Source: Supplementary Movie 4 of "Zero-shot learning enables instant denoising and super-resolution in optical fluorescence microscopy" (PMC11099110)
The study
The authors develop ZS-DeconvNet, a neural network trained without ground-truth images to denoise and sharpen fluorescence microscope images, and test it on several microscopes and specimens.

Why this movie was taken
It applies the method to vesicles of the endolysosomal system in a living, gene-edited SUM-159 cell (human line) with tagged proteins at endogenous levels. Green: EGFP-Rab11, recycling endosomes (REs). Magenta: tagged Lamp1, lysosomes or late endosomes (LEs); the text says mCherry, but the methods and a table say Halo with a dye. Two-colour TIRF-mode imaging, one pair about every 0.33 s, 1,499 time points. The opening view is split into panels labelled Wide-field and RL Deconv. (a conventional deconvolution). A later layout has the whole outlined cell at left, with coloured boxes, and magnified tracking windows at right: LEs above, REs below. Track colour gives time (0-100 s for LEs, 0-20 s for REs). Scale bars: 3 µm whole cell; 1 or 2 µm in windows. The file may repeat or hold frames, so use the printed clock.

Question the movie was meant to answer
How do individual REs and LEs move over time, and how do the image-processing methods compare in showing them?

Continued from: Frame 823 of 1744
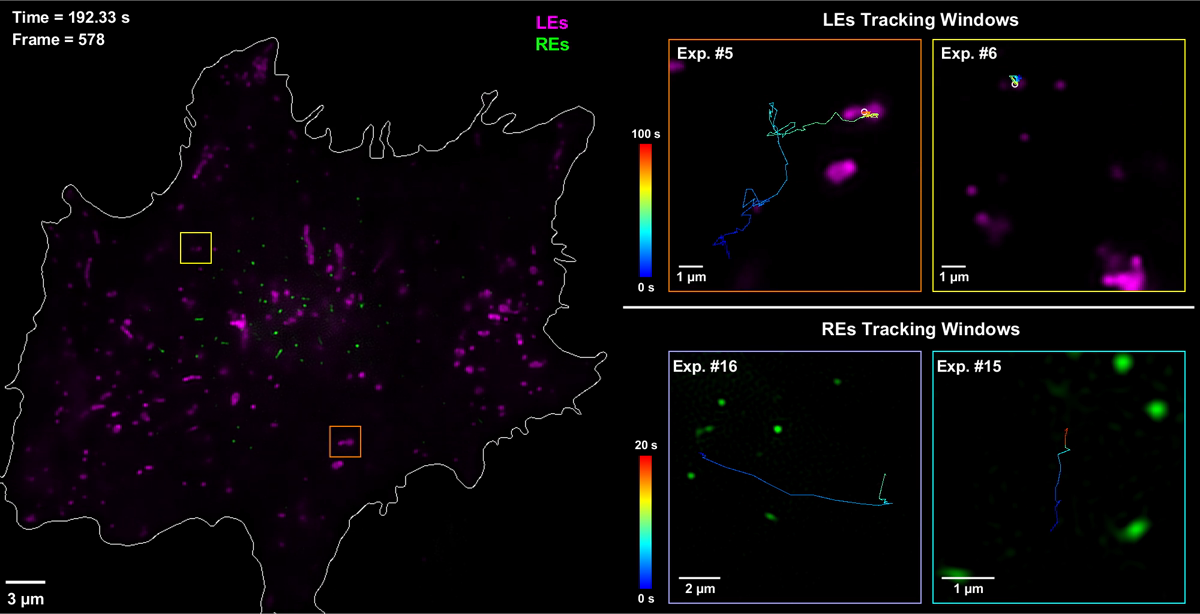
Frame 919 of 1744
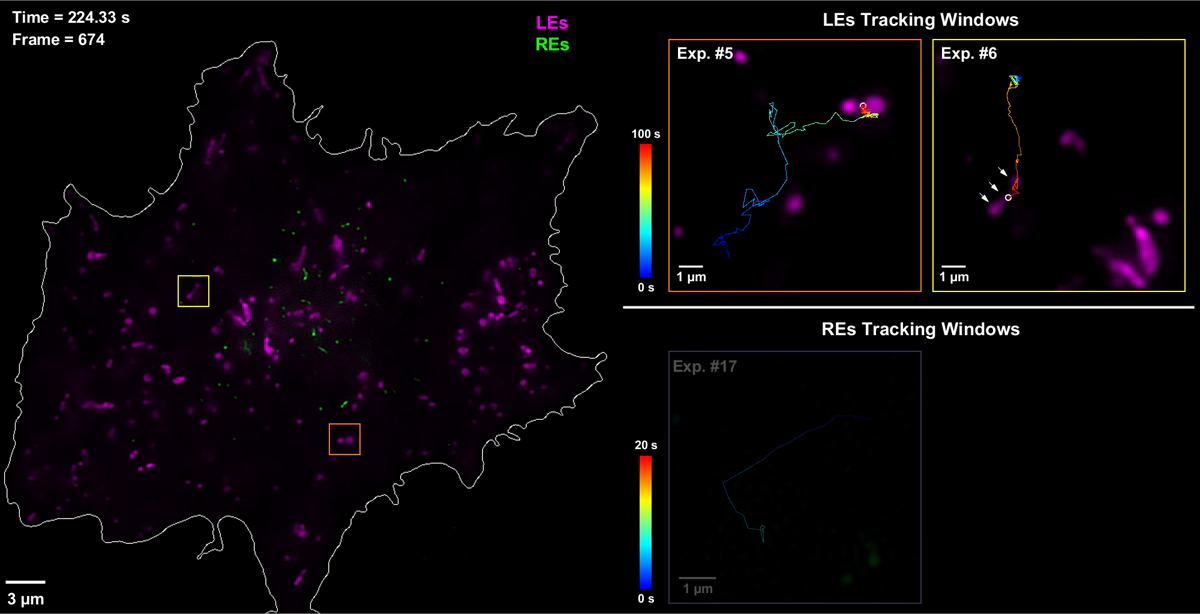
The small Lamp1 compartment has finally been released, so its long pause was a reversible hold, as expected for tethering. It stays within a fraction of a micrometre of its site until about 201 s, then travels 3-4 µm by 212 s at 0.3-0.4 µm/s, far slower than the Rab11 runs. From about 203 s it is a strand of three beads about 2 µm long with a brighter leading end, suggesting motors pull the front while the rear drags or remains attached. It then stalls, and by 224 s the front bends aside from a faint remainder. That could be a turn, fission or closely spaced compartments separating.

The parked Lamp1 rod now resolves into two round bodies side by side, so division or two neighbours moving apart are both possible.

A Rab11 carrier runs about 4 µm, turns sharply and nearly fades from view, and by 209 s a spot sits at the end of a bright Rab11 tubule. The tubule then shortens and is gone by 215 s, with faint diffuse Rab11 around its last position, while the tracked spot remains distinct until 218 s and vanishes within a second. Merging is therefore not supported. Loss of the tubule by fusion with the plasma membrane would fit the faint haze, but retraction or defocus could look similar.

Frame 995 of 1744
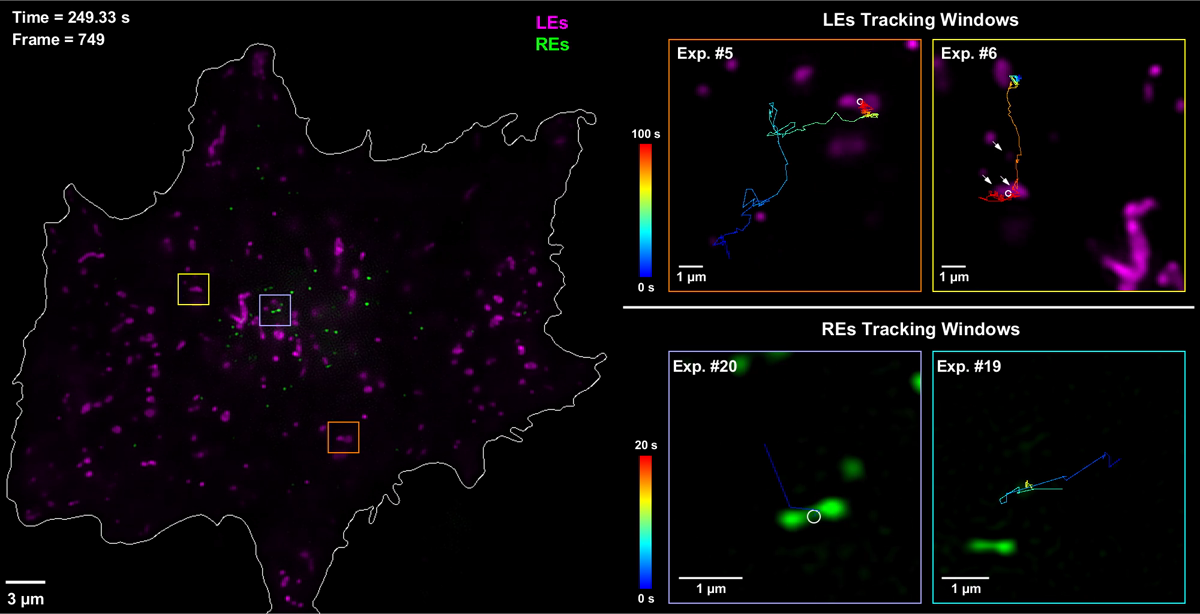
The cell now shows its best candidate so far for Rab11 carrier fusion with the plasma membrane. One carrier runs about 2-3 µm, jitters in place as a bright spot from 228 to 231 s, and at 232 s is replaced by a broad, dim Rab11 haze that fades over the next second or two, while a bright neighbour stays in view. A regional focus change is therefore unlikely. The sequence fits Rab11 dispersing after docking and fusion; uncoating could look similar, haze near the centre fluctuates, and the moment of spreading was not resolved.

A second Rab11 carrier goes from a spot to a tubule nearly 2 µm long as it moves toward the centre by 232 s. It then reverses partway, is compact by 238 s, dims and vanishes by 243 s. Opposing motors could explain the stretch and reversal; its end is ambiguous.

The beaded Lamp1 strand turns sideways and shuttles about 1.5 µm along a new line. By 249 s one bead lies well apart from the others, favouring fission or separation over a simple turn. The parked Lamp1 pair stays together throughout, suggesting contact or shared tethering.

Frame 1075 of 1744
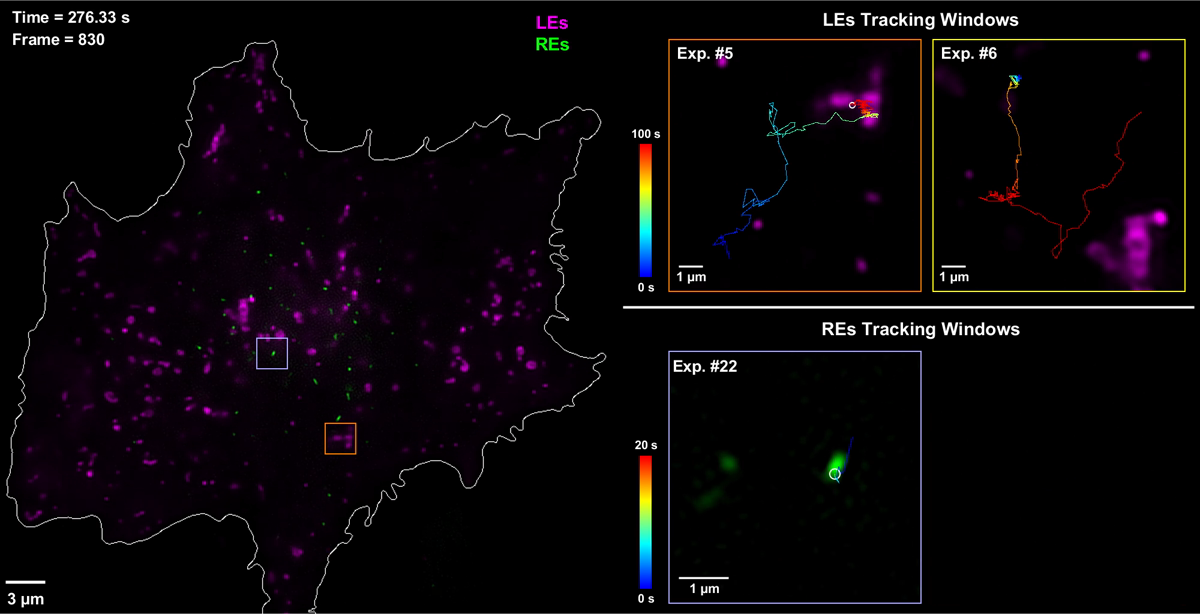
The beaded Lamp1 strand now comes apart into at least three bodies, strengthening the case for fission or separation over a simple turn. One leaves its site after about 257 s, loops, then travels toward the cell centre and past a large Lamp1 cluster, covering roughly 7-10 µm of path by 275 s. A second follows about 1 µm along the same route by 267 s, while a third remains near the original approach path. Different motor loads or tethers would separate them, but compartments merely in contact could do the same.

The parked Lamp1 pair still shuttles locally, with extra bodies crowding around it.

One two-lobed Rab11 carrier changes the balance between its lobes, is still bright at 256 s, and loses both almost together within the next second. Another runs almost 3 µm, holds as a rod for about 4 s, rounds up at 263 s and is gone a second later, with a brief faint graininess around its site. Fusion or departure from the TIRF field could explain either loss; the graininess is too weak to count as spreading. A third makes a short run, then holds as a rod for more than 10 s while neighbours come and go, suggesting local tethering.

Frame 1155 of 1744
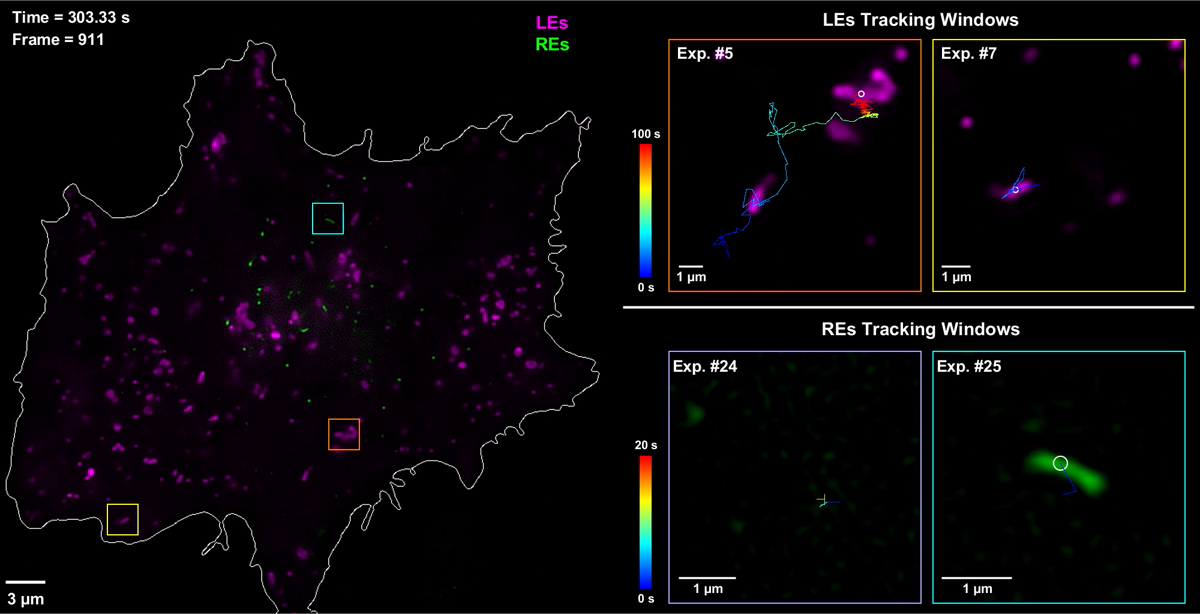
Rab11 carriers show fast delivery followed by holding and loss. Between 278 and 280 s, one runs 7-10 µm from the central region at 3-5 µm/s, probably on kinesin. It stalls as a stretched rod, shortens to a spot by about 286 s and is gone by 291 s. The rod held earlier vanishes between 280 and 281 s, and another bright spot sits almost still from 288 to 301 s before vanishing by 302 s. Each of these losses takes only about a second from a well-defined spot, as expected for fusion after docking. Only a slight glow accompanies the last, and no clear spreading is seen, so exit from the TIRF field remains possible.

A two-lobed Lamp1 compartment near the cell margin shuttles within about 1-2 µm, suggesting a loose tether or opposing motors. The parked Lamp1 group rearranges without dispersing. By 302 s another Lamp1 body lies along the inbound path at the old looping site, hinting at a reused microtubule, though chance overlap is possible. More Lamp1 and Rab11 bodies appear centrally, through inward transport or movement into the TIRF field.

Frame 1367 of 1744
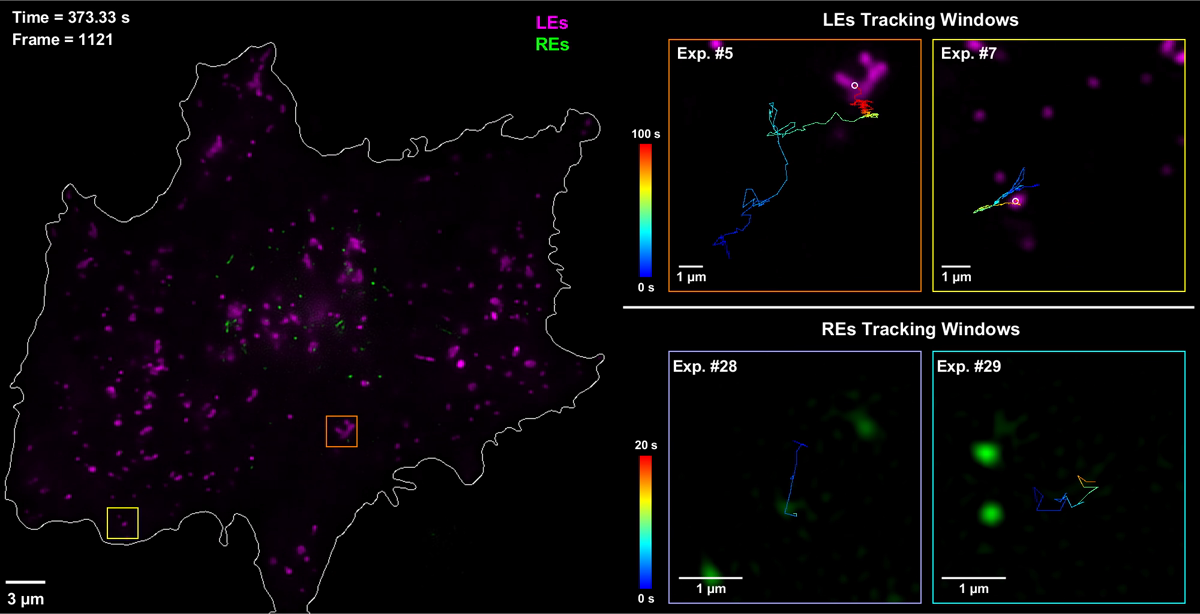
Local holding dominates, and another strong candidate for Rab11 carrier fusion appears. A rod held from about 317 s rounds up to a spot at 325-326 s; at 327 s only a dim core remains inside a diffuse Rab11 halo, which is gone a second later while neighbouring spots stay bright. That fits docking, rounding and then dispersal of the marker into the plasma membrane, although uncoating could look similar.

Other carriers shorten before loss without a halo. One tubule about 1.2 µm long compacts by 307 s and then sits still until 319 s; another holds as a tubule until 337 s, rounds up and is gone by 340 s. A later carrier runs about 1 µm, holds for some 14 s and vanishes. Another creeps less than 1 µm and disappears by about 364 s while two bright neighbours remain, so a regional focus change is unlikely.

The two-lobed Lamp1 compartment moves over 1 µm away, stretched along its path, nearly retraces it, then diverges onto a new line by 362 s and rounds up. Opposing motors along one microtubule, then a crossing one, would explain this better than a fixed tether. The parked Lamp1 group becomes branched without dispersing. The body at the old looping site fades by 338 s without a clear inbound run, weakening the reused-microtubule idea.

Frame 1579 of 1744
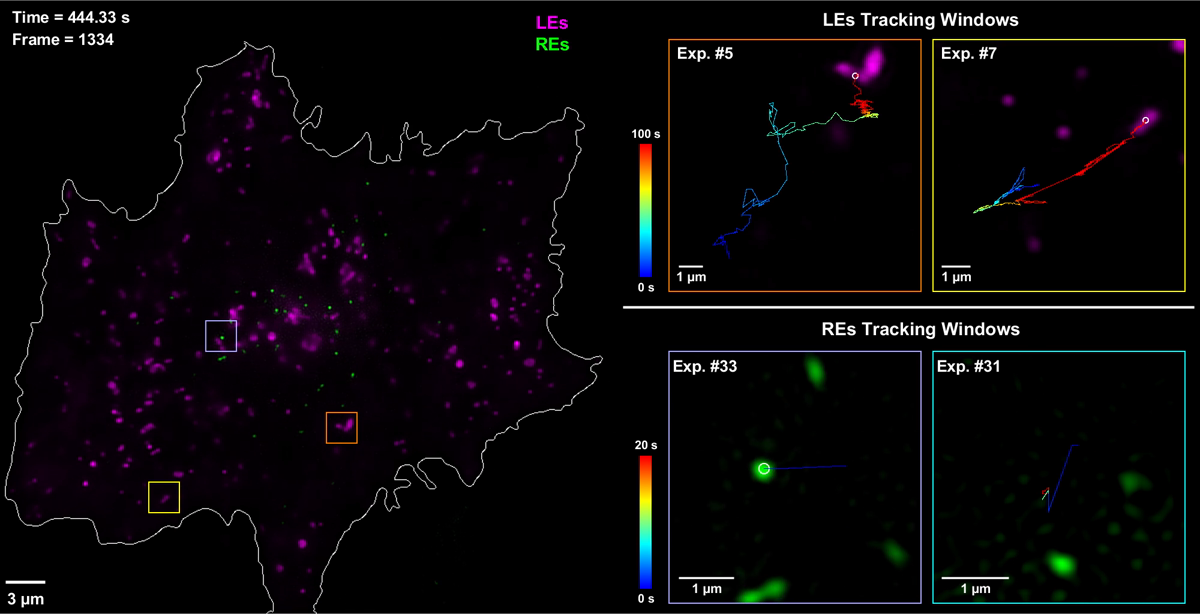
One Lamp1 compartment has left the margin on a reversible journey toward the cell centre made of short bursts and long pauses. It lingers until about 396 s, jumps about 2 µm inward within a second, and is roughly 3 µm inward by 404 s. It backs up more than 1 µm along the same line by 416 s, waits about 12 s, then jumps inward again near 428 s to end about 4-5 µm from its starting site. Net progress is slow, but the jumps are fast and retrace one line, which strengthens the case for dynein and kinesin competing on a microtubule over a fixed tether. The parked Lamp1 group stays anchored, its branches settling into a rod beside a rounder body.

One Rab11 carrier makes the longest hold among the tracked examples, nearly 50 s: a tubule about 1.5 µm long shortens to about half that by 432 s, rounds up by about 438 s and is lost between 441 and 442 s. Retraction or loss of tension after motors detach could explain the shortening. Another runs about 4-6 µm by 384 s, holds for more than 20 s, then dims over a few seconds and is gone by 408 s. No spreading is seen, so fusion remains unproven; the second one's slower fade would also fit drifting out of the TIRF field.

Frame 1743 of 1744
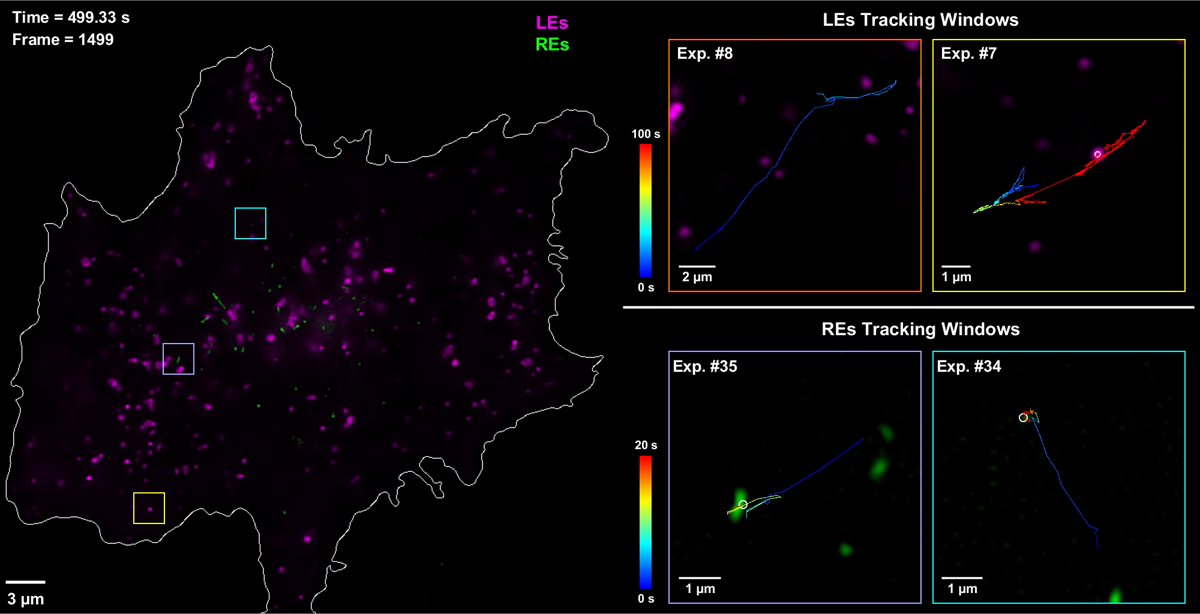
Both routes end the movie with transport still bidirectional. The Lamp1 compartment that had moved inward in bursts reverses again, backing about 2 µm outward along its inbound line by 493 s, which adds support for opposing motors on one microtubule. Another Lamp1 compartment starts at the lower margin, waits until 467 s, then travels 9-14 µm (the scale bars disagree) by 476 s, roughly parallel to the cell edge and with a brief backtrack. After a pause of about 4 s it reverses and runs 3-4 µm back by 484 s. Lysosomes can therefore be redistributed around the periphery, in either direction, without passing through the central cluster.

One Rab11 carrier runs about 3-4 µm outward and stretches into a two-lobed tubule at 471 s, then shrinks and dims gradually to a faint spot by 480 s and is barely evident by 488 s. Its later track jitter is therefore weak evidence of movement, and the slow fade fits leaving the TIRF field or bleaching better than sudden fusion. Another disappears by 460 s while neighbours stay bright, with no spreading seen; fusion or TIRF exit would fit. A third runs outward, shuttles about 1.5 µm, then lies crosswise to its path, perhaps engaging a crossing microtubule.

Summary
Rab11 recycling endosomes and Lamp1 late endosomes/lysosomes form largely separate populations in this cell. Rab11 carriers concentrate centrally, while Lamp1 compartments also extend to the margins. One early Rab11-Lamp1 pairing dissolves within about 3 s. Both classes alternate directed runs with local holding, as expected for kinesin and dynein working on microtubules, although neither motors nor tracks are labelled.

Rab11 carriers make the briefest, fastest moves, often at 3-5 µm/s: two follow nearly the same outward arc in about 2 s each, by 133 and 138 s, and another covers 7-10 µm in 2 s by 280 s. Many then hold, shorten to a spot and vanish within about a second while neighbours stay bright. Two losses, at 232 and 327 s, leave a brief diffuse Rab11 halo, so fusion is likely there but still unproven.

Lamp1 journeys are longer and more varied. One compartment passes the central cluster and reaches the far margin within about 12 s, then later runs partway back. Another holds for over 70 s, is released near 202 s, stretches into a beaded strand and comes apart by 276 s. Near the margin, one repeatedly reverses along one line, in short bursts between pauses. Transport and local holding thus remain reversible throughout.

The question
The movie answers it partly. Individual movement is clear for selected carriers: fast runs, stalls, reversals and abrupt losses of Rab11 (frames 247-1743), and longer Lamp1 journeys that mix fast bursts, pauses and retraced paths (frames 247-1743). Selection, different tracking durations, scale bars that disagree about 1.5-fold and some tracks continuing without a clear vesicle prevent population comparisons.

The processing comparison covers one held time point (frames 75-179). Wide-field haze blurs central compartments; RL deconvolution separates them but adds grain; ZS-DeconvNet keeps the larger structures with less grain. There is no independent reference for faint vesicles, and the methods are never compared on moving carriers, so better tracking is not shown directly.

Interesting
Rab11 tubules or rods often shorten to spots before loss (for example 90-100, 303-320, 317-328, 326-340 and 397-442 s). This could be tension release, then docking and fusion. The shortening is fairly secure; fusion is uncertain except as the best reading of the halos at 232 and 327 s. In HeLa cells, depleting Rab11 sharply reduces TIRF-detected exocytosis of transferrin receptor vesicles [PMC4571095]. A pH-sensitive cargo such as transferrin receptor-pHluorin, imaged with Rab11, would test whether the abrupt losses here are such events.

One Lamp1 group stays parked from roughly 160 to over 400 s while changing shape, and another compartment is held, then released. Local anchoring, perhaps at ER contacts or microtubule crossings, is moderately likely. Imaging ER and microtubules alongside Lamp1, then perturbing contact proteins, would distinguish these.

Lamp1 compartments become rounder late: the share more than twice as long as wide is about a fifth to a quarter until 250 s and about a sixth after 300 s, while the number resolved rises by about a third. The central cluster shrinks mainly in the first 100 s and then changes little. Light stress, altered motor pulling or fission could contribute. Confidence in a biological cause is low, because bleaching, TIRF depth and processing could alter apparent shape and number. Shape measurements in raw volumetric data at different light doses, with unexposed controls, would test this.

